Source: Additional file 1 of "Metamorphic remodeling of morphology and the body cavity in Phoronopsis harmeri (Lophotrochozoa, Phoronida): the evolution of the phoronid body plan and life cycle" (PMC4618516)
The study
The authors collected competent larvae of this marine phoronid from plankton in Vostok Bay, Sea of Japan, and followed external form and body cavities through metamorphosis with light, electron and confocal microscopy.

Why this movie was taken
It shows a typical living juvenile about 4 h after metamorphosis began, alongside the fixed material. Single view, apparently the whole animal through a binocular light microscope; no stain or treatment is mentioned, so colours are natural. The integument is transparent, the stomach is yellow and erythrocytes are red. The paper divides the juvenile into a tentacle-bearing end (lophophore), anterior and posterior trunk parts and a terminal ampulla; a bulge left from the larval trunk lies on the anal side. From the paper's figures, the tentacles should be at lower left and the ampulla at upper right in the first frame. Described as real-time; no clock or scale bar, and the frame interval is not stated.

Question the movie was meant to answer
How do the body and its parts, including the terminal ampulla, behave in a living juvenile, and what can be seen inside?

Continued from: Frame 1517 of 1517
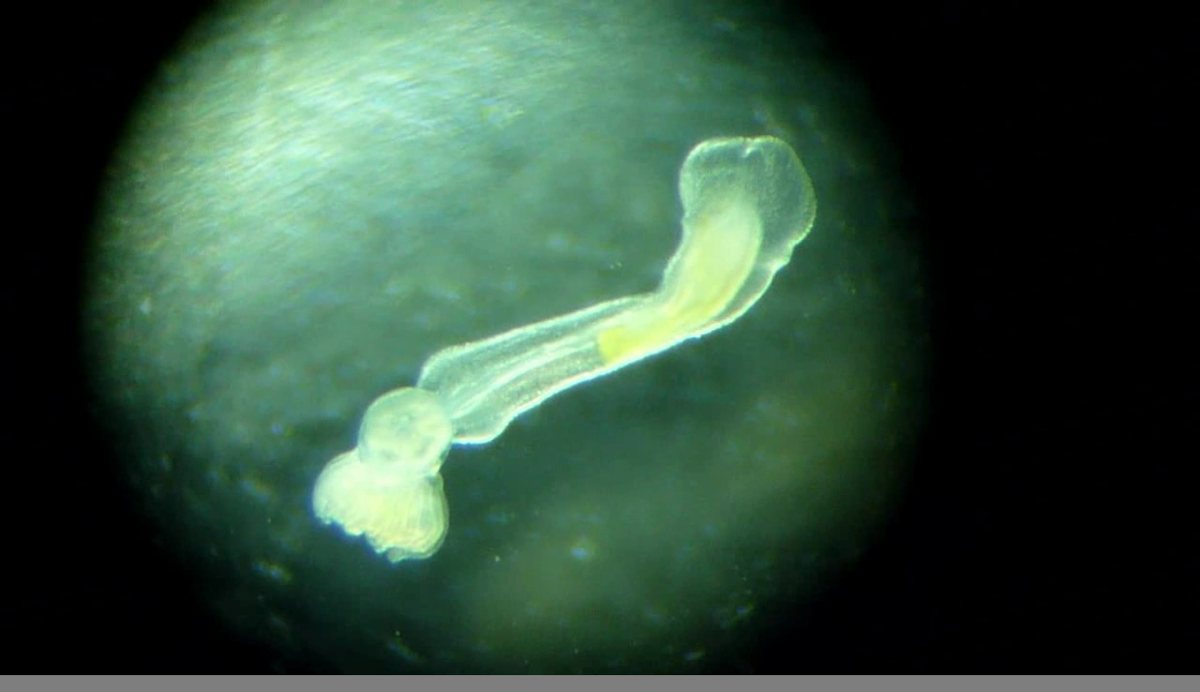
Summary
The juvenile works as a muscular hydrostat: muscles probably reshape a transparent body wall around coelomic fluid and a loosely held gut. No clock is shown, so times are frame numbers. It began extended with a rounded ampulla (1), then shortened as the gut slid rearward into the ampulla (85–277). It curled its lophophore away from the anal side, then re-extended through a thinned waist (305–461), and steered back toward the anal side with little length change (505–533). By 725 the lophophore had finished that swing and partly undone it, the gut had moved forward, and a neck set off a clear, rounded ampulla, which then crumpled into lobes for much of the next interval (725–917). After straightening (917), the front bent and retracted modestly as the crown folded over it (985), then re-extended while the ampulla hooked the opposite way (1057–1125). The posterior trunk narrowed as the ampulla swelled into a dome (1169–1257). Later the ampulla folded in at its tip and largely reopened as steering reversed twice (1449–1517). One-sided longitudinal contraction probably steers and circular contraction probably extends, but neither muscles nor pressure were seen directly.

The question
The movie answers this partly. Behaviour is shown clearly: the anterior trunk bends, shortens and extends (277, 461, 985, 1057), and the lophophore flexes somewhat independently of the larval-trunk lobe (305, 985, 1125, 1221). The ampulla is not a passive balloon: it necks off (725), crumples (725–917), hooks (1057–1125), swells into a dome (1169) and folds inward (1449), and it can change while the lophophore is still. Inside, the pigmented stomach, gut strands and clear coelomic space are visible throughout. Blood is answered poorly. A granular reddish patch along an anterior strand is present from the first frame and recurs (85, 277, 725, 917), and an orange-red patch flared at the stomach's front during the first strong bend and faded on re-extension (305–461), but no comparably strong patch accompanied the second (985–1057), and no cells or flow were resolved. In this species, coelomic fluid movement early in metamorphosis breaks up the larval blood masses and sends erythrocytes into the vessels (PMC4026883), so displacement by bending is plausible. Anchoring was not tested, and a single view leaves body roll and volume uncertain.

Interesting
1. The wall opposite the anus repeatedly forms a pouch just behind the lophophore (1, 505, 917, 1169–1221, 1517). It could be a compliant region that buffers coelomic fluid during bending. I am fairly sure it recurs, less sure why. Tracking injected beads in the coelom and staining wall muscle would separate filling from folding.

2. The stomach slides within the trunk, its rear entering and leaving the ampulla (277, 725, 1449). Loose suspension could let the body wall change shape without straining the gut. I am confident about the sliding, but only moderately about the suspension, because roll adds overlap. Two-angle filming and sections of the mesenteries would test it.

3. The wall opposite the anus often stays finely crenated, even when bending should lengthen that side (513, 1125). It may hold reserve surface left by the recent eversion, or the crenation may be normal muscle-driven wrinkling. I am unsure. Imaging relaxed juveniles and older stages would show whether it smooths under anaesthetic or disappears with growth.

